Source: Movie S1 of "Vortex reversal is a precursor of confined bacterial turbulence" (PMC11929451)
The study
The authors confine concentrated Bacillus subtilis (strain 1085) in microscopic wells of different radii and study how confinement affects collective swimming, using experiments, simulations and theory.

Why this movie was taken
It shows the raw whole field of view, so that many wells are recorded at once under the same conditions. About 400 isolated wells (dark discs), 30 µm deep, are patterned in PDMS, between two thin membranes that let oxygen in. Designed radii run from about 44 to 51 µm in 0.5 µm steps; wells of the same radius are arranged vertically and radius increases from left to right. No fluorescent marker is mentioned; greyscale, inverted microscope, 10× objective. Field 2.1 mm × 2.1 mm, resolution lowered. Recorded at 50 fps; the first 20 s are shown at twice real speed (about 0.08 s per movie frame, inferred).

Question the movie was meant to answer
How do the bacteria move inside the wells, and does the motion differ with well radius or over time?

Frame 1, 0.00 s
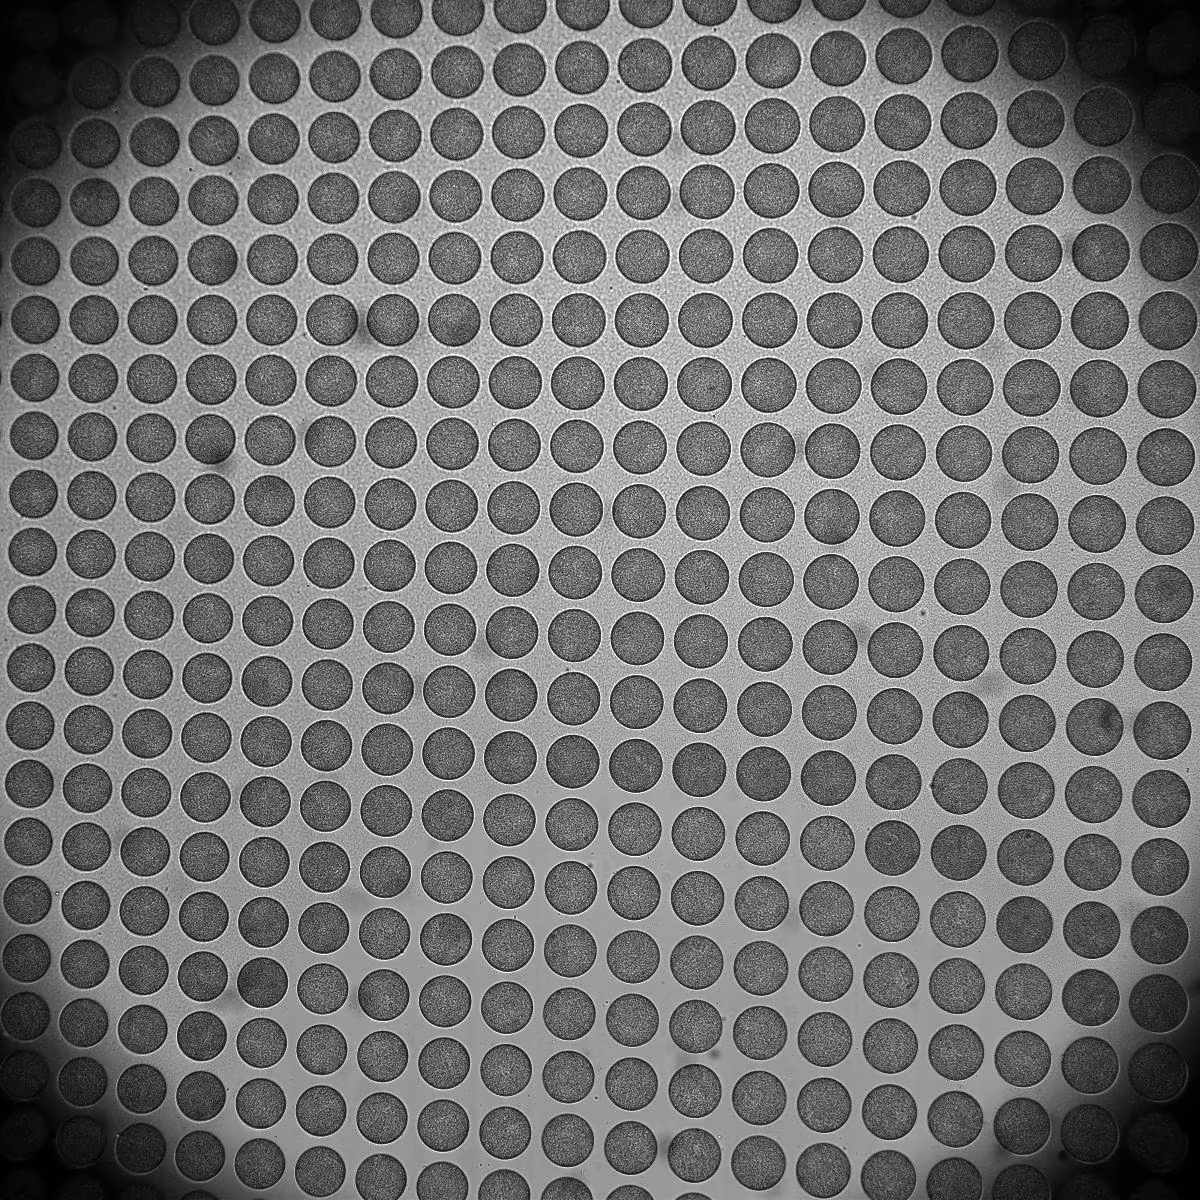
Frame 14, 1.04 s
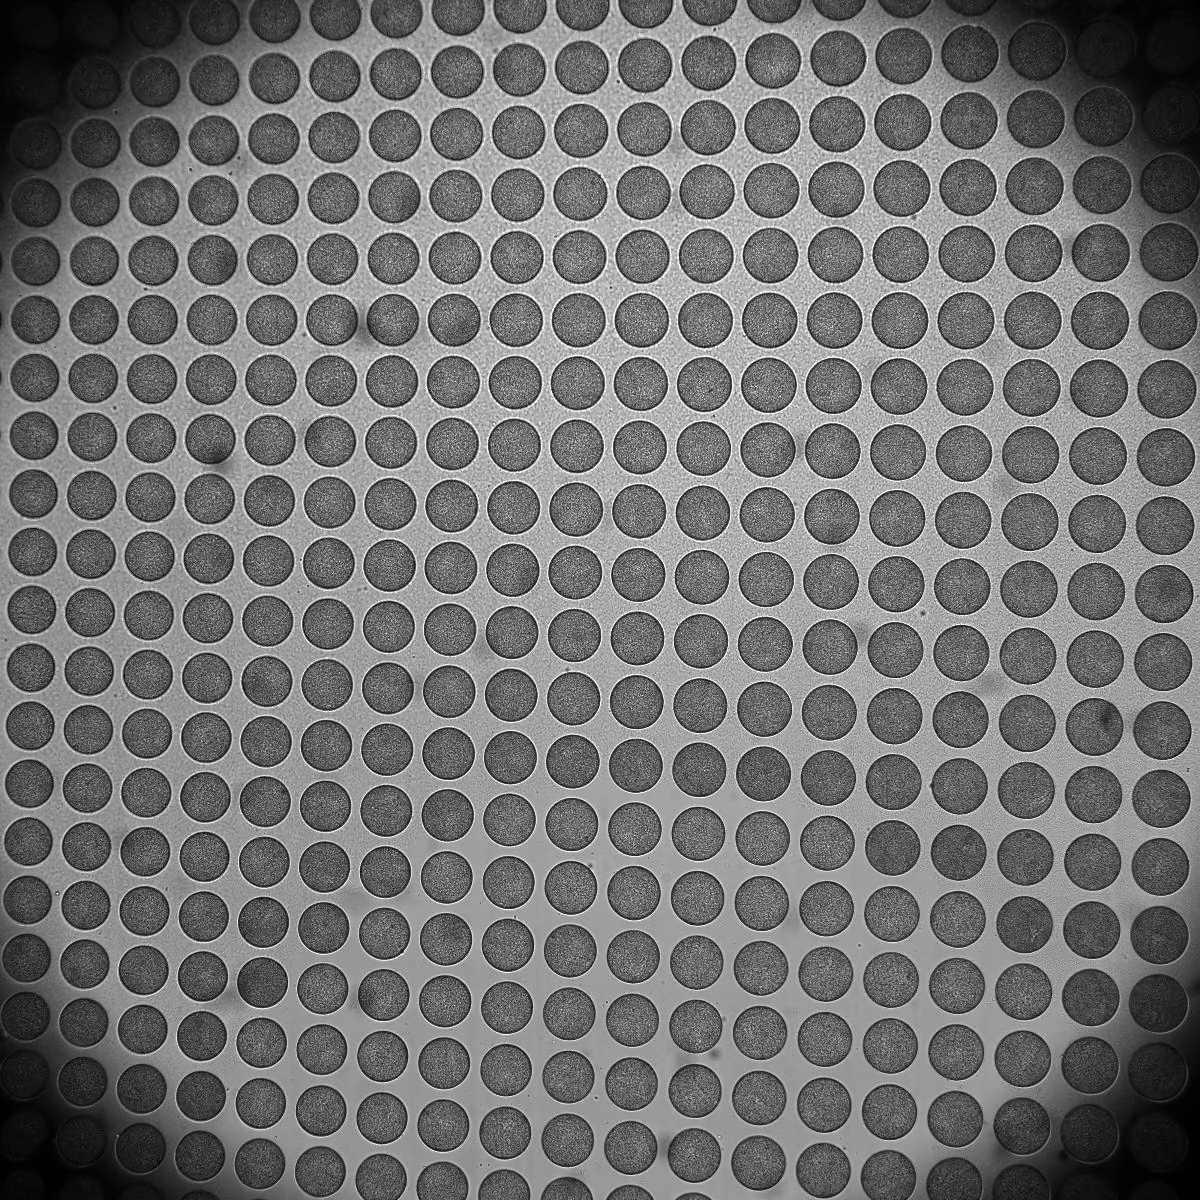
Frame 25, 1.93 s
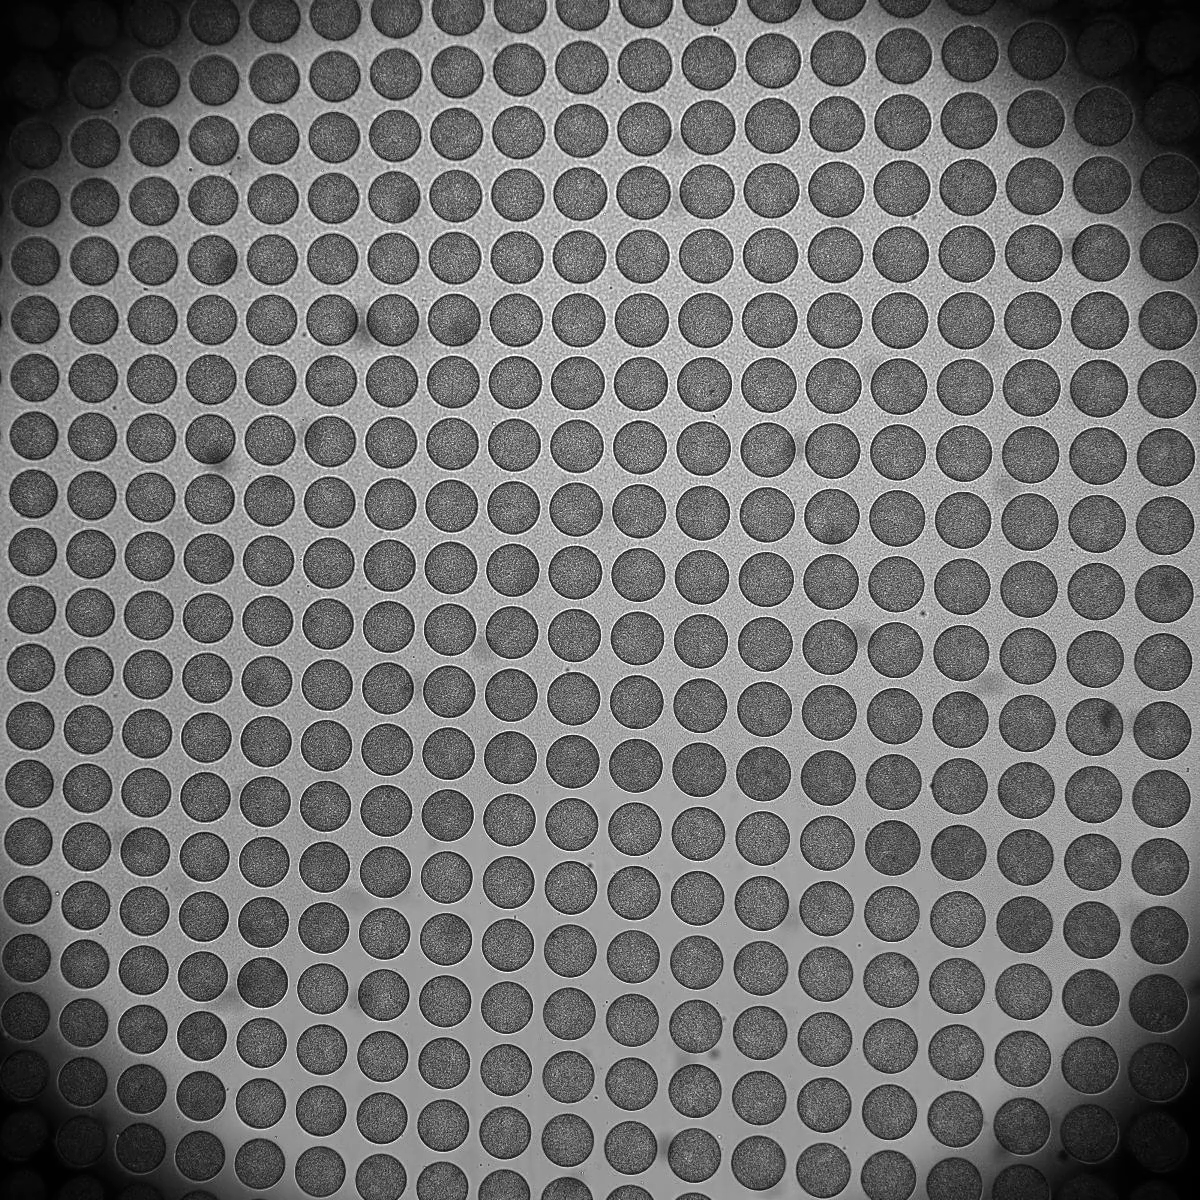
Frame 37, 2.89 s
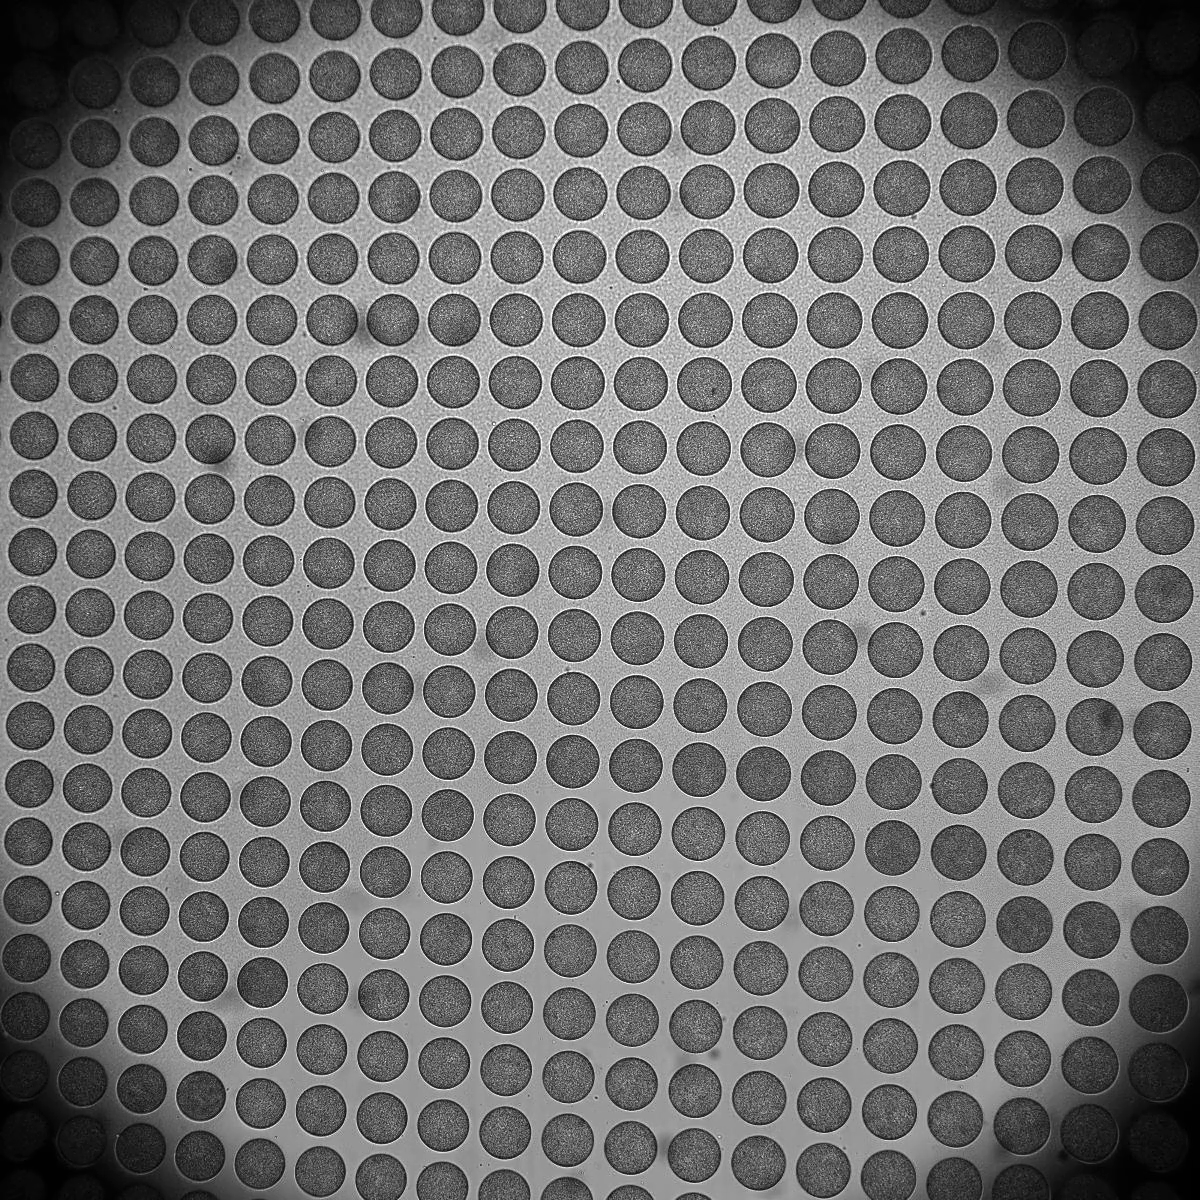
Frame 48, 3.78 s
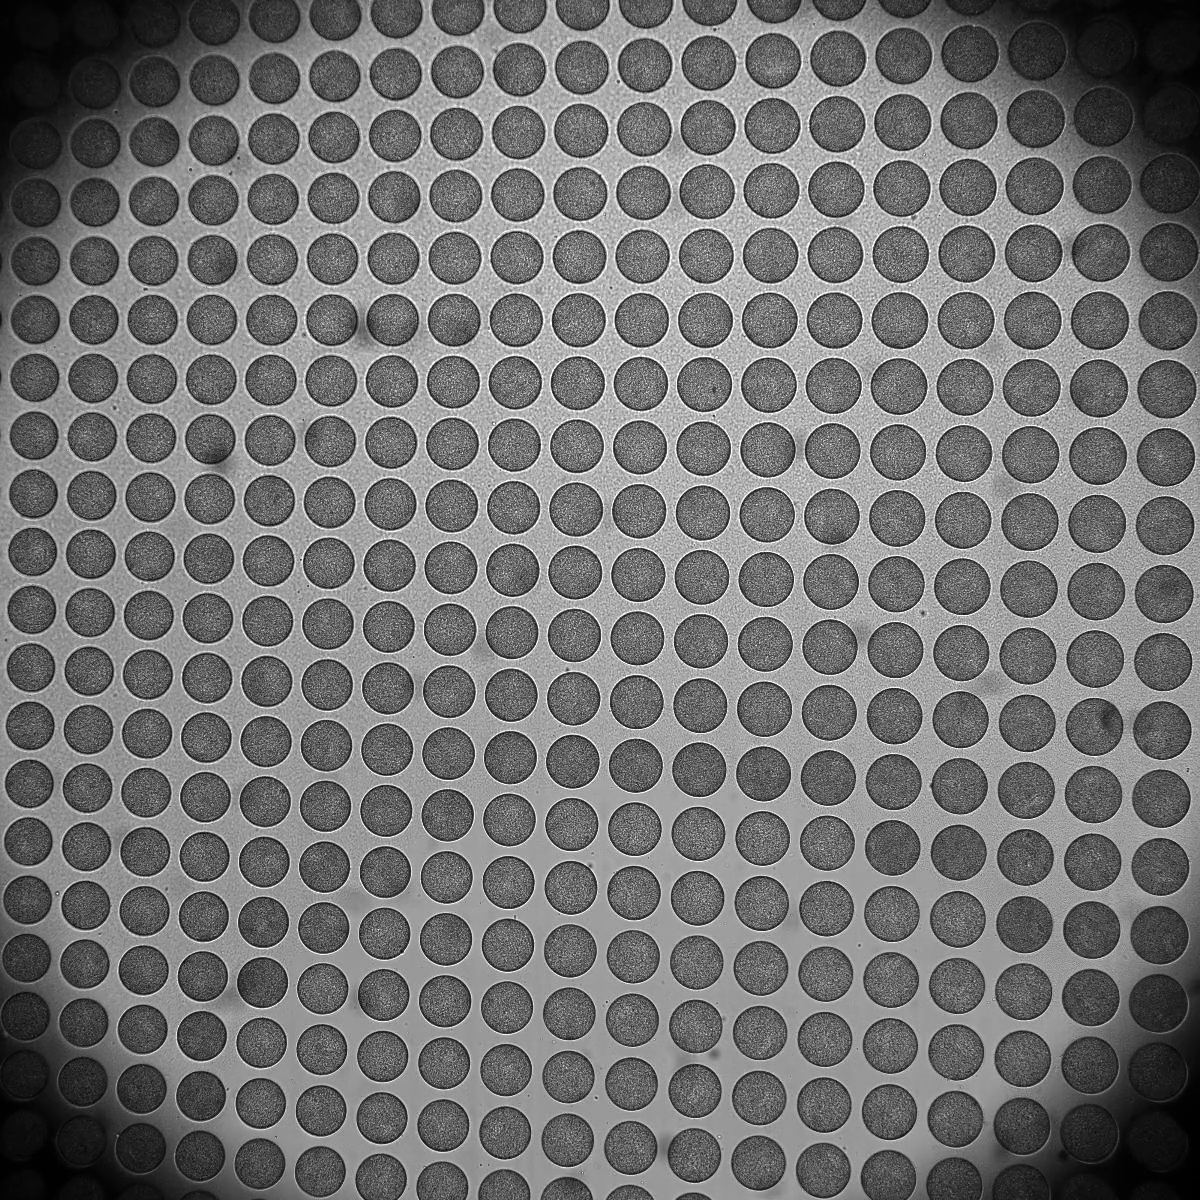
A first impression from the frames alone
Rotational order falls sharply over a radius range of only about 15%. The notes give net rotation as about 66%, 57% and 42% of local speed in the smallest, middle and largest thirds, with similar local speed. Wells that never changed sense number 48 of 75, 39 of 77 and 17 of 75, and sustained reversals occurred in 18, 14 and 32 wells. Reversals do not rise between the small and middle wells and then roughly double, which hints at an onset near a critical radius instead of a gradual weakening. Such an onset would suggest that a second flow mode becomes able to grow once the well is wide enough.

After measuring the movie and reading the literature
Bigger wells break the single bacterial whirlpool
In one 20-second recording, 97 of 193 wells narrower than 48 micrometres in radius kept turning one way but only 10 of 99 wider ones did, which is the source paper's own main result.

Dense swimming Bacillus in a round well tends to form one whirlpool. The first reader noticed that slightly larger wells lose this order and suspected a critical radius at which another flow mode can grow. The loss of order is confirmed. The onset is favoured, and the mode explanation comes from the paper, not from these pixels.

What limits the claim: radius and horizontal position are nearly the same variable here (correlation 0.99) and no shuffled array exists. A jump added to a straight line is not significant in the paper's clean region (p=0.37 and 0.21) and only marginal in all wells. 'Similar local speed' was not verified.

What is seen: across 292 wells, rotational order falls 0.81, 0.74, 0.60 by thirds of radius, and wells that never change sense number 55/98, 42/97, 10/97. Split at 48 µm, a cut chosen after looking, 97/193 smaller and 10/99 larger wells never reverse; in the clean rectangle 42/68 and 6/42. There, neither order nor reversals vary with radius on either side of the cut, as a step would give. Still, 81/193 smaller wells show a sustained reversal, so the boundary is blurred. As the axisymmetric share of vorticity falls, the n=1 and n=2 shares rise, which fits mode growth but does not test it.

Leakage is a confound the reader did not know about. Leaked wells are biased clockwise (0.72 against 0.49), but order at matched radius is unchanged and the split at 48 µm holds inside and outside.

Other movies: three of four scored wells fit (steady at 45.0 and 45.2 µm, reversing at 49.3 µm). The fourth reverses 31 times yet measures 43.5 µm, and a 42.4 µm well looks disordered. The paper reports a lower size limit with random motion at 42.9 µm (Fig. S4), which may cover both, so the rule should not be extended below about 44 µm.

The paper reports the finding in its title. Its Fig. 2C plots spin correlation time against radius over 150 s, with a collapse near 48 µm; Fig. S6 shows fast reversal at 48.0 µm; theory has modes n=0, 1, 2 becoming unstable in turn. Vortex loss above a critical diameter is also known in Enterobacter.

This is a correct rediscovery with low novelty. What remains is that excluded, leaked wells follow the same trend.

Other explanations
(1) Position (oxygen, focus, light), about 6%: cannot be excluded, since radius and x correlate 0.99 and there is no shuffled array. Against it: at fixed x, order falls with R (partial r -0.21, p=0.0003; -0.18, p=0.002 adding y and y²), while at fixed R the x effect has the opposite sign (+0.14, p=0.015).
(2) Leakage between membranes, about 3% as main cause: paper excludes leaked wells for clockwise bias. Clockwise fraction 0.72 outside and 0.49 inside; order at matched R does not differ (p=0.83), but reversal counts do slightly (p=0.009). The split at 48 µm holds in both regions.
(3) Density, about 3%: R correlates with the brightness proxy (-0.42), order hardly (0.13); trend survives it as a covariate. The paper blames density for scatter near the transition.
(4) Radius effect without an onset, about 25%: allowed by the jump tests; disfavoured by Fig. 2C and by no trend within either side in the clean region.

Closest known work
Nearest: PMC11929451 (source, opened): same recording and same result, longer, with simulation and theory; 119 clean wells and correlation time instead of reversal counts. PMC8112864 (opened at passages): Enterobacter in circular wells, vortex order falls with diameter, critical about 98 µm (swarming) and 34 µm (planktonic); other species, coarser sizes, splitting rather than reversal in the passages read. PMC6203773 (opened at passages): B. subtilis among pillars, most stable lattice at 70 µm, quasi-turbulent above 100 µm; pillars, not closed wells. Left as new: only that the leaked wells, which the authors excluded, follow the same trend.

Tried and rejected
Corrected from my first report: I had placed movie other2 at about 49 µm 'by eye' and called its bar inflated by arrows. The recheck shows a clean 69-pixel bar, so it stays at 43.5 µm and counts against.
A first estimator with a wide displacement window gave order 0.58 in both outer thirds, NaN in the middle and no mean trend. Split-half tests of 32 settings showed it was noisy; the replacement was chosen on split-half agreement, not on the radius trend.
A flat-then-falling hinge was no better than a line. In the 57 wells with the least background motion neither step nor sigmoid clearly beat a line.
The clockwise bias (190 of 292 wells) is explained in the SI as leakage.

